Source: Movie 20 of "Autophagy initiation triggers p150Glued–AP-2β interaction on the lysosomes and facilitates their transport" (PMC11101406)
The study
The authors use cultured neurons and non-neuronal cell lines to ask whether inhibiting the kinase complex mTORC1 affects the association of the dynactin subunit p150Glued with the adaptor subunit AP-2β, and whether it affects organelle transport along microtubules.

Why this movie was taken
It belongs to a live-imaging comparison of rapamycin-treated and DMSO control cells; the frame label "RAPA" marks this as the treated one. Rat2 rat fibroblasts were electroporated with Lamp-1-GFP (green, marks Lamp-1-positive organelles such as lysosomes) and imaged about 22 h later, after 2 h in 100 nM rapamycin, an mTORC1 inhibitor. Single panel, spinning disc confocal. The methods give 0.3 s intervals for 3 min (600 frames); the file has 600 frames but only about 300 distinct ones, so the true step between distinct images is unsure. No clock is printed. The scale bar length is not printed; from the paper's pixel size (100 pixels = 6.8 µm) it would be about 10 µm if the movie was not rescaled.

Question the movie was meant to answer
How do Lamp-1-positive organelles in the cell centre and periphery move in a rapamycin-treated cell, in which directions and how fast, compared with a control cell?

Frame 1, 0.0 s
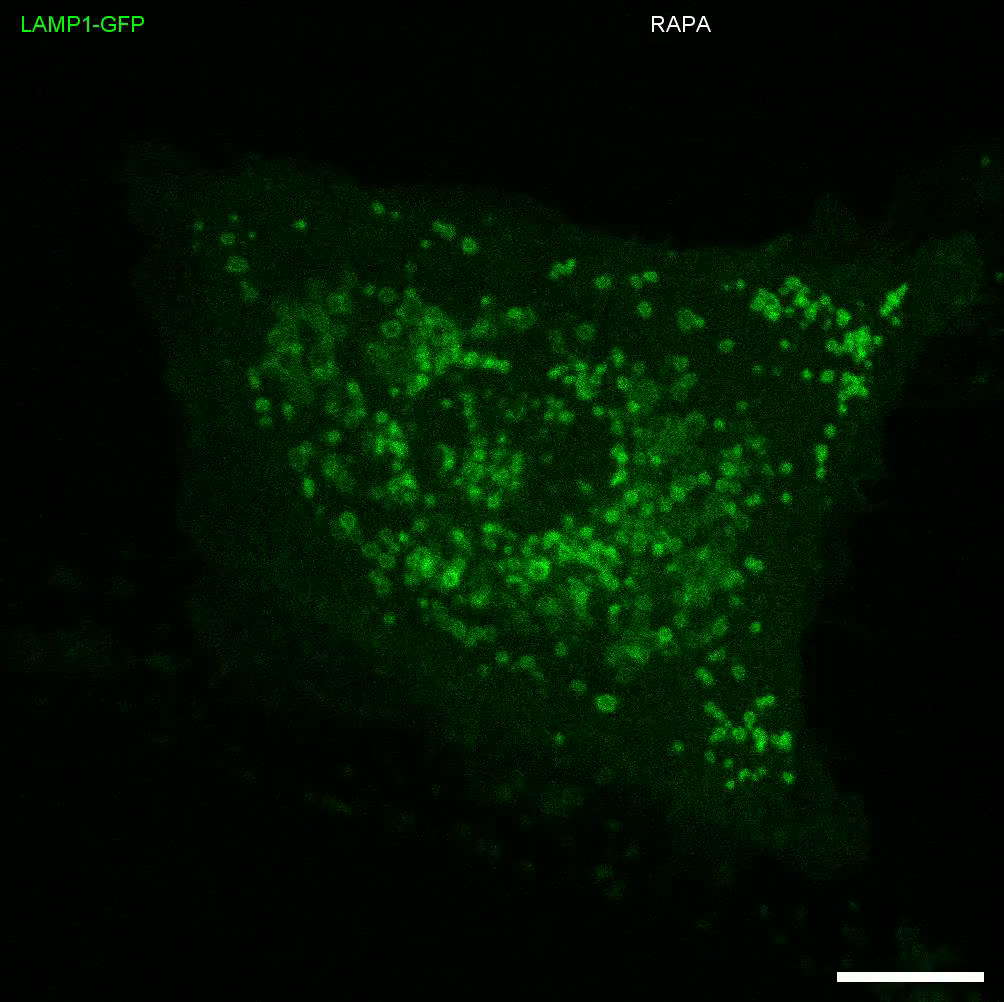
This flat, polygonal Rat2 fibroblast carries Lamp-1-GFP in the limiting membranes of its late endosomes and lysosomes, so the larger ones appear as rings around unlabelled lumens. Fainter signal across the cell outlines its spread body and probably includes Lamp-1 in the plasma membrane or biosynthetic pathway.

In fibroblasts generally, these organelles ride microtubules whose plus ends mostly point toward the cell edge. Kinesins carry them outward, and dynein with dynactin, which includes p150Glued, carries them inward. Opposing motors, adaptors and tethers produce runs, pauses and reversals. mTORC1 itself is activated on lysosomal membranes, and its inhibition by starvation often gathers lysosomes near the nucleus in other cells. Here, after 2 h in rapamycin, the experiment asks whether reduced mTORC1 activity alters these movements.

The cell holds a large, mixed lysosomal population. Most organelles crowd the central cytoplasm around darker areas, at least one of which is probably part of the nucleus, while dense groups also occupy two corners of the cell and scattered ones lie between. Rapamycin has therefore not collapsed the population into a single perinuclear cluster. A few organelles line up in short rows, possibly along shared microtubules, but one frame cannot show direction or speed, and any drug effect needs the DMSO control.

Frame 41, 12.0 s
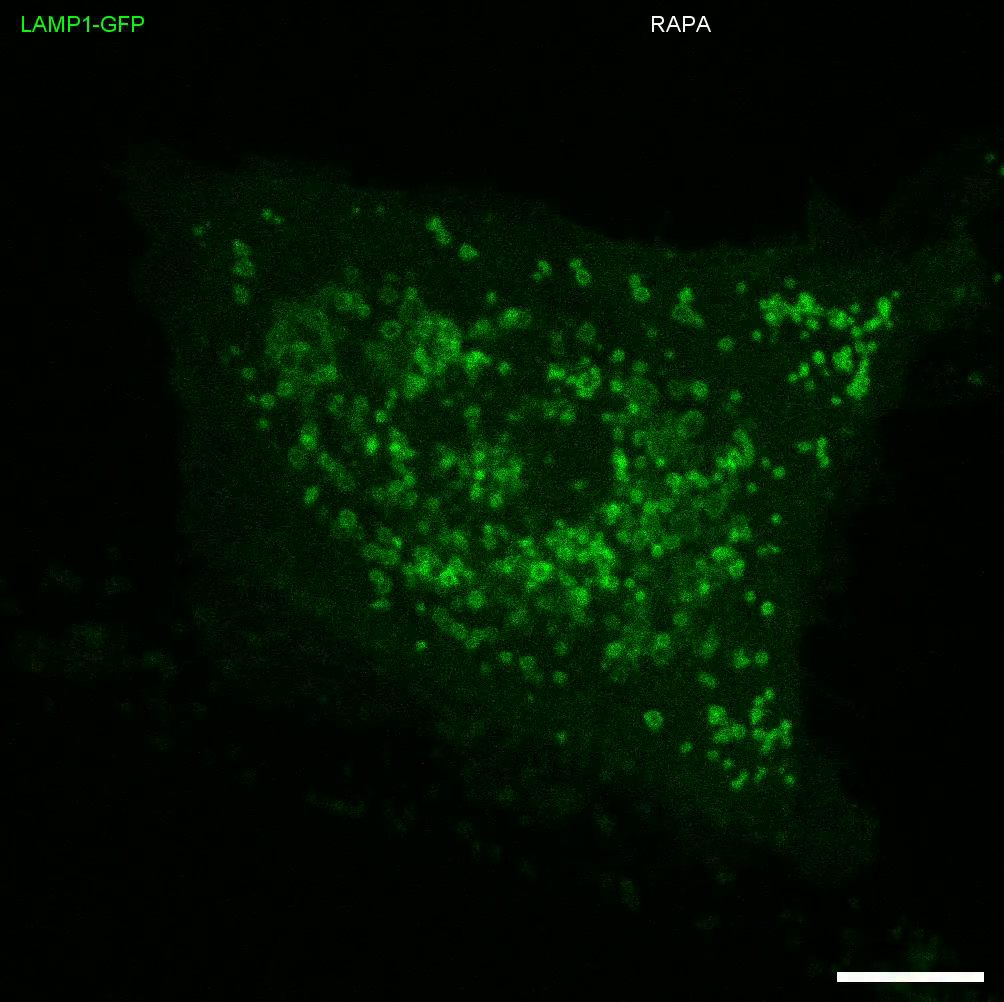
Lamp-1-positive organelles are still being moved in this rapamycin-treated cell, but unevenly: a few make directed runs while most jostle locally. A large ring-shaped lysosome below the central group barely moves for about 4 s, then travels toward the nearby corner cluster, covering roughly 3 µm at about 0.4 µm/s if the frame timing and scale hold. Its pause followed by a sustained run suggests motor engagement or release from a tether rather than diffusion. Travel toward that corner suggests kinesin, but its path is partly sideways and microtubule polarity is unlabelled, so dynein is not excluded.

Smaller organelles in the peripheral corners rearrange without dispersing, so local movement and retention probably coexist there. Near the cell centre, organelles briefly form lines and the lines break up, consistent with shared tracks, though crowding prevents secure tracking. The overall central and peripheral distribution persists, so any net inward or outward shift is too small to see over 12 s.

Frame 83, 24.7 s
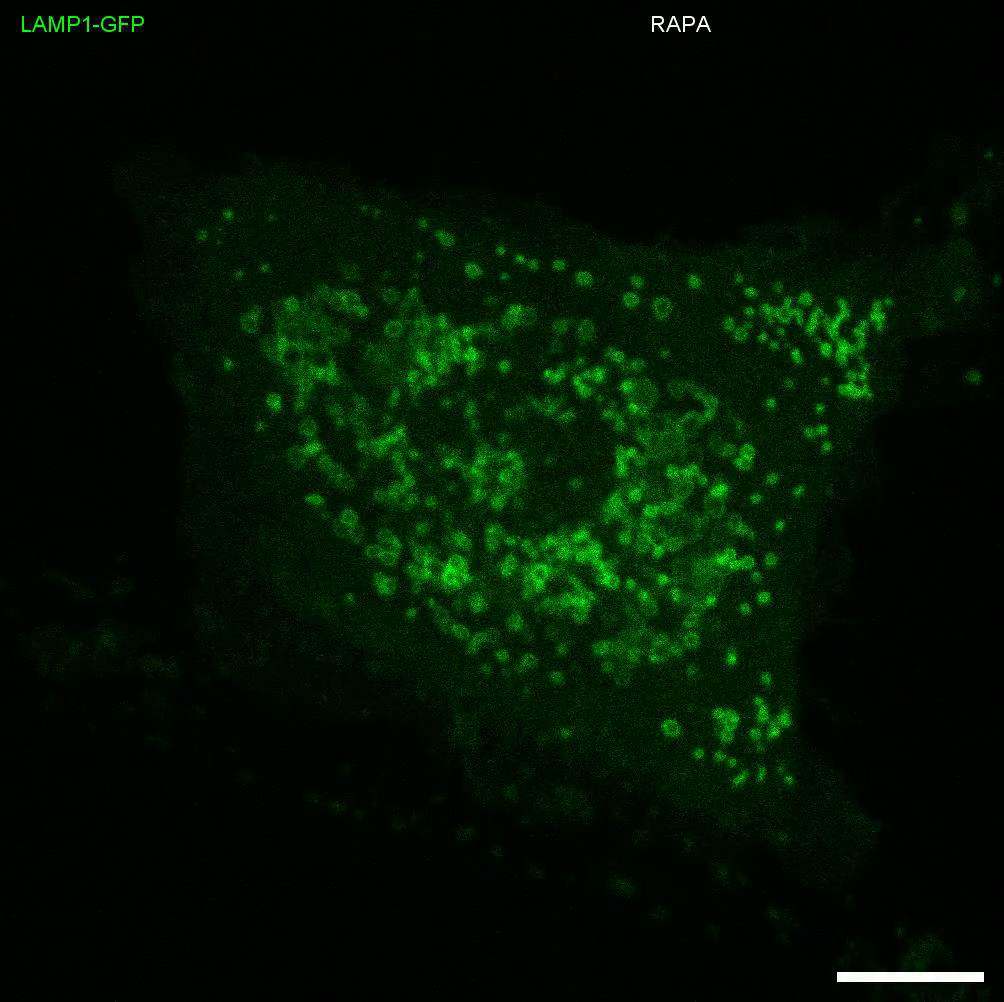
Individual Lamp-1 organelles keep switching between movement and rest, and one makes a fast run inward. On the flank opposite the corner clusters, a short column breaks up by about 20 s, and its large ring briefly touches smaller neighbours. The ring then travels nearly 3 µm between about 21.6 and 24.6 s, close to 0.9 µm/s, from the thin margin toward the central group. This speed and direction suggest dynein with dynactin, although neither motor nor microtubule is labelled. Inward transport is therefore available to this organelle after 2 h in rapamycin.

The large lysosome that ran toward the lower corner cluster only creeps until about 18 s, then shifts roughly 1 µm further the same way by the end. Loss of motor engagement or re-tethering could explain the stall. Stop-and-go travel is common for lysosomes in other cells, so it cannot by itself be attributed to rapamycin.

Along the upper margin, paired organelles separate into a looser row of single ones, suggesting independent transport after brief contact. Near the central group, a curved strand forms, either a membrane tubule or aligned organelles. The corner clusters reshuffle but persist, so these individual runs produce no obvious net relocation.

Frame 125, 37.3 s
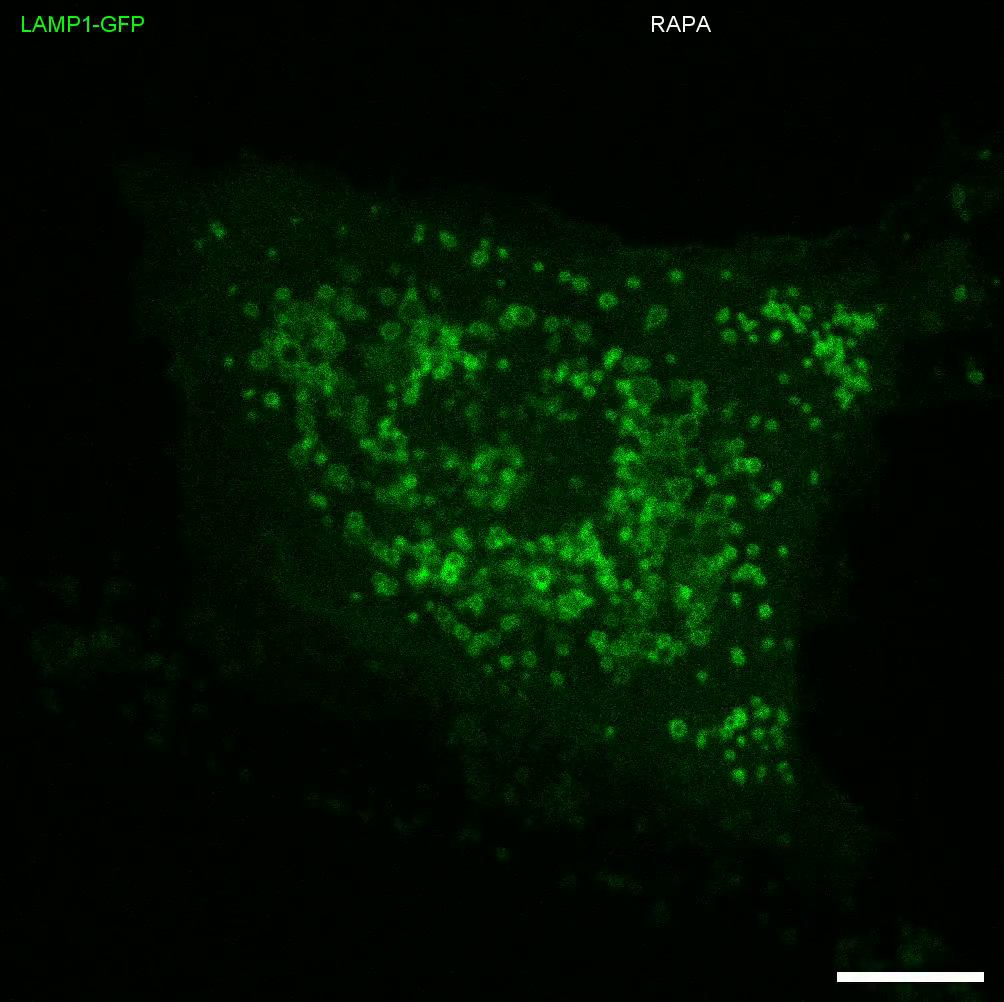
Large Lamp-1 organelles near the cell centre stay largely anchored while smaller ones around them keep exchanging positions. Two ring-shaped lysosomes below the nuclear region and a large one beside it hold place throughout, probably through tethering, crowding or balanced motors. The lysosome stalled near the lower corner creeps only about 0.5 µm, so its earlier run has not resumed.

Near the upper margin, a ring stays put for about 8 s, then shifts roughly 0.8 µm inward and becomes teardrop-shaped. Such stretching suggests local motor pulling on a membrane still held elsewhere, perhaps by dynein, although contact with a small vesicle could look similar.

The curved strand near the central group breaks into separate spots within about 6 s, through either tubule fission or aligned organelles parting. Below the upper corner cluster, a tight trio rearranges and disperses. Both corner clusters persist, again without clear net relocation.

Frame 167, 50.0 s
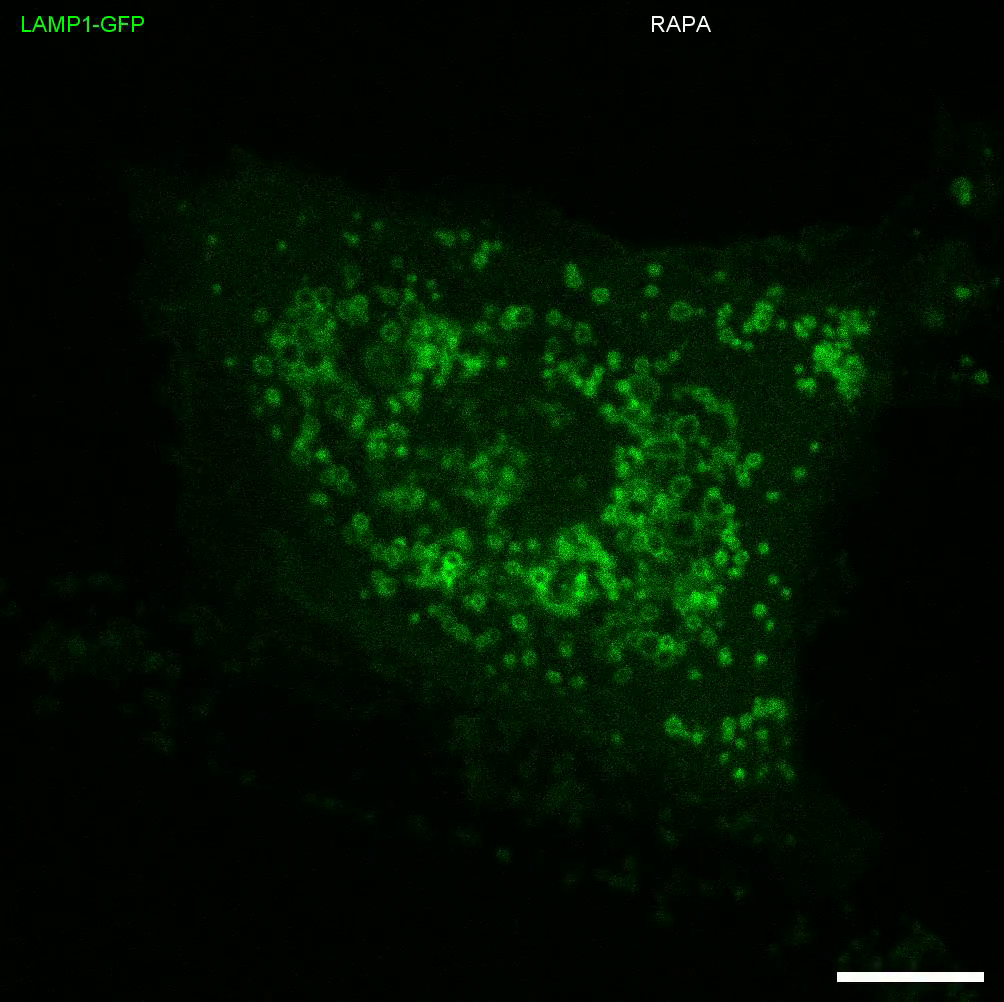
Some Lamp-1 organelles resume travel after long rests, while the anchored central ones stay put. The teardrop-shaped organelle near the upper margin rounds up within about 2 s and stays in place until about 44 s. It then moves about 1.7 µm toward the upper corner cluster at roughly 0.3 µm/s, mostly parallel to the cell edge. Its recovery fits release of a local pull or parting from a touching vesicle. The sideways route leaves the motor uncertain.

On the outer flank of the central group, an arc of Lamp-1 membrane several micrometres long takes shape over the last 4 s or so. Either a motor is drawing out a tubule or organelles are queuing along a curved microtubule. Below the nuclear region, organelles curl around an unlabelled space beside a ring that still holds its position, probably clustering against another compartment.

The lysosome near the lower corner remains stalled, with a smaller organelle now beside it. Both corner clusters reshuffle but persist, so motors are clearly still active under rapamycin without obvious bulk relocation.

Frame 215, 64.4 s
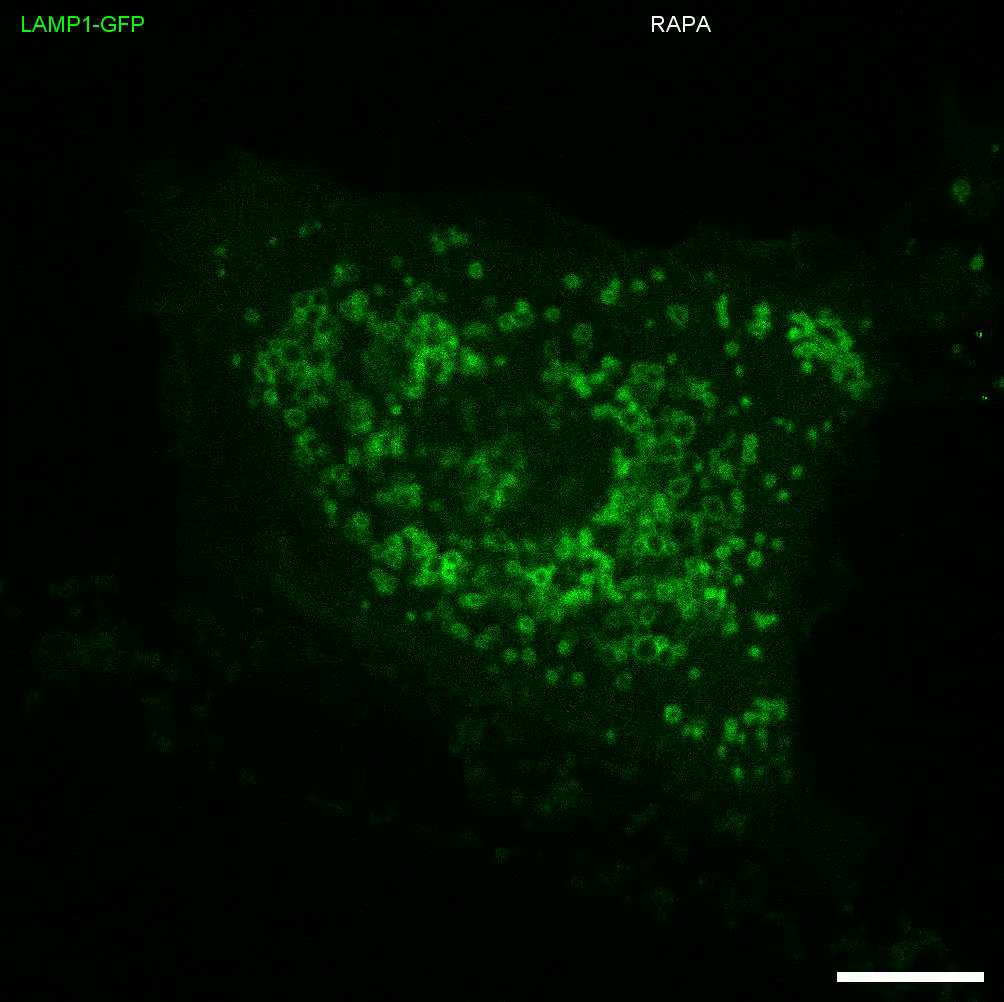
Lamp-1 organelles are still being sorted locally, with short shifts, reversals and changing neighbours. The arc on the outer flank of the central group shortens and breaks up within about 5 s, leaving separate organelles and a compact remnant. A retracting or dividing tubule and a dispersing queue remain possible.

Along the upper margin, a small organelle that had just moved toward the corner reverses, returning about 1.4 µm parallel to the cell edge by about 53 s, then rests. Nearby, the smaller of a touching pair leaves its partner and covers about 2 µm between about 57 and 61 s, also along the edge, to touch the next ring. Both paths keep roughly the same distance from the nucleus, so neither tells dynein from kinesin. The reversal fits opposing motors on one organelle, or a switch between tracks.

The upper corner cluster becomes a tighter, elongated chain as organelles on its inner side join or realign with it, suggesting short-range delivery plus retention. Near the lower corner, the stalled lysosome is again a round, separate ring, displaced slightly inward, so its earlier contact was probably transient. Organelles still curl around the unlabelled space below the nuclear region, and the overall distribution is unchanged.

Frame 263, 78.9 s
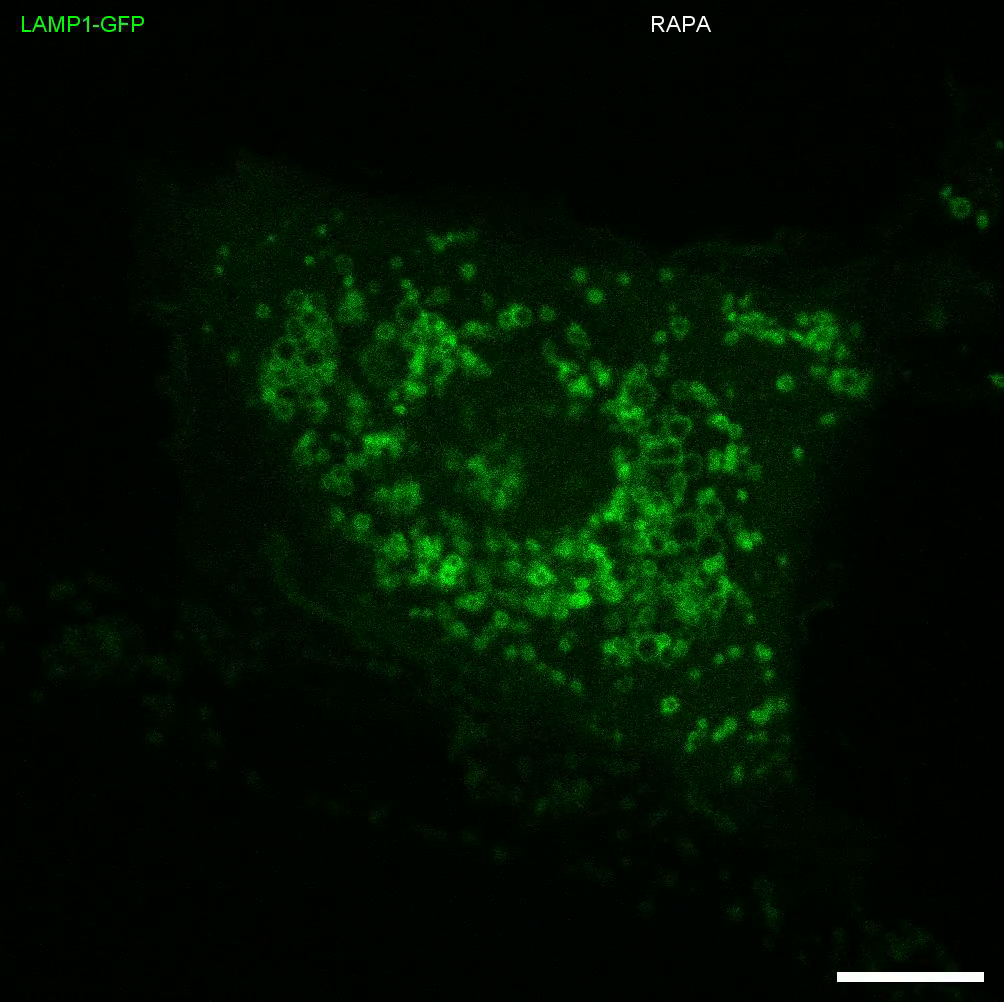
The corner populations are being redistributed locally along line-like paths. By about 72 s, Lamp-1 organelles on the inner side of the upper corner cluster have joined it in a row several micrometres long, roughly parallel to the cell edge, which persists to the end. Meanwhile a ring-shaped group separates at the tip of the corner. The cluster's tight chain was therefore temporary, and its members probably part along microtubules in both directions, though crowding hides individual tracks and motor identity.

The lower corner cluster also looks looser, its organelles regrouping into short oblique chains with one reaching inward, while the nearby stalled lysosome shifts only about 0.5 µm. This corner has lost about half its brightness since the start while the central organelles have not, so some of its members are probably leaving the focal plane rather than the cluster. On the outer flank of the central group, an arc of separate spots reappears by about 74 s, close to where the first one lay. Its recurrence favours organelles queuing on a lasting curved track or boundary, without excluding a tubule.

The large rings below the nuclear region remain anchored. Rapamycin-treated organelles can thus still spread out locally, with no clear collapse toward the nucleus.

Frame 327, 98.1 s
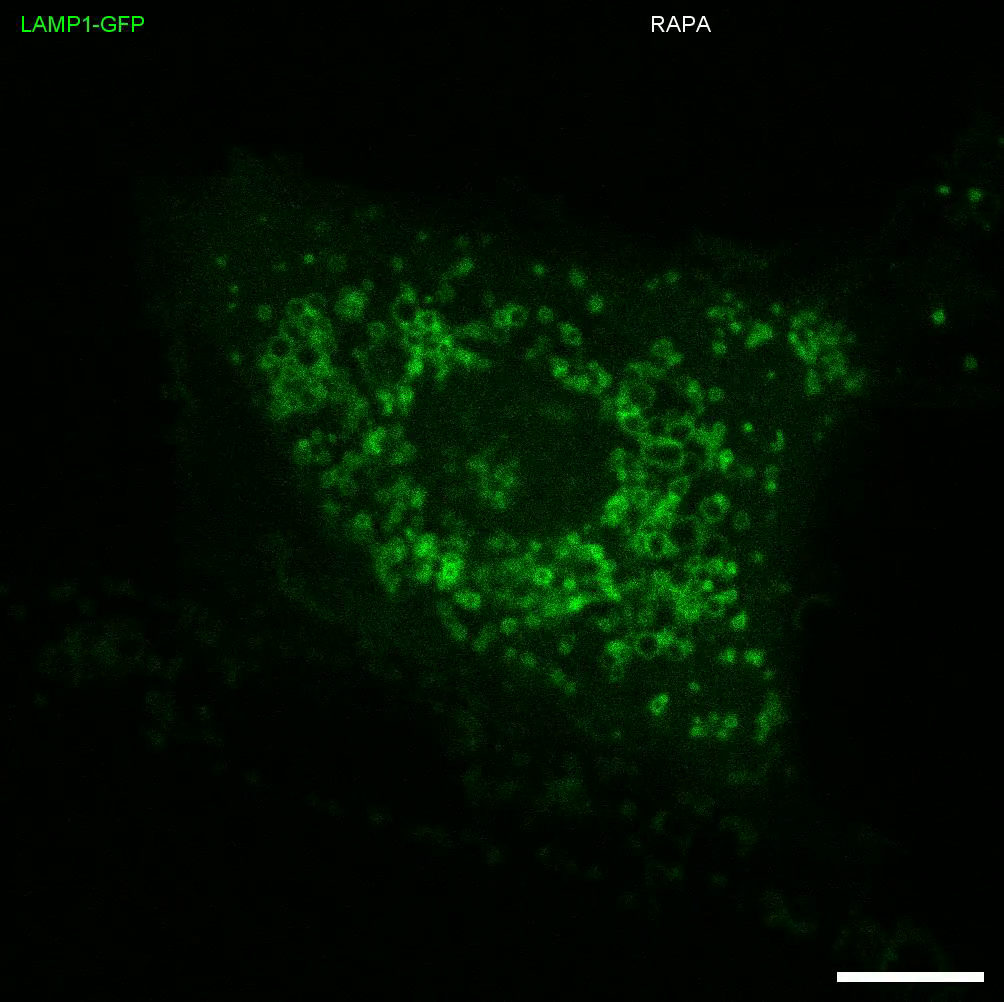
Lamp-1 organelles that had joined the upper corner cluster now part from it, so that attachment was brief. Gaps open in the row by about 88 s, and by the end a loose inner group is separated from a compact group at the corner tip. Motors on individual organelles probably pull them apart along nearby tracks, while tethering or a local track organisation holds the tip group. The tracks and motors remain unlabelled.

Near the lower corner, the long-stalled lysosome gains a partner. A small Lamp-1 organelle approaches from about 88 s and touches it by about 92 s. After that the two can no longer be told apart, and the joint body looks elongated and lies roughly 0.6 µm to the side where the partner arrived. Docking explains the new shape well, and fusion is possible, but a membrane marker alone cannot show whether contents mix. The adjacent chains regroup into short rows and single organelles.

The arc on the outer flank of the central group breaks into small groups by about 88 s, again fitting a transient queue better than a stable tubule. The large rings near the nuclear region stay anchored, so rapamycin-treated organelles keep exchanging neighbours without visible net relocation.

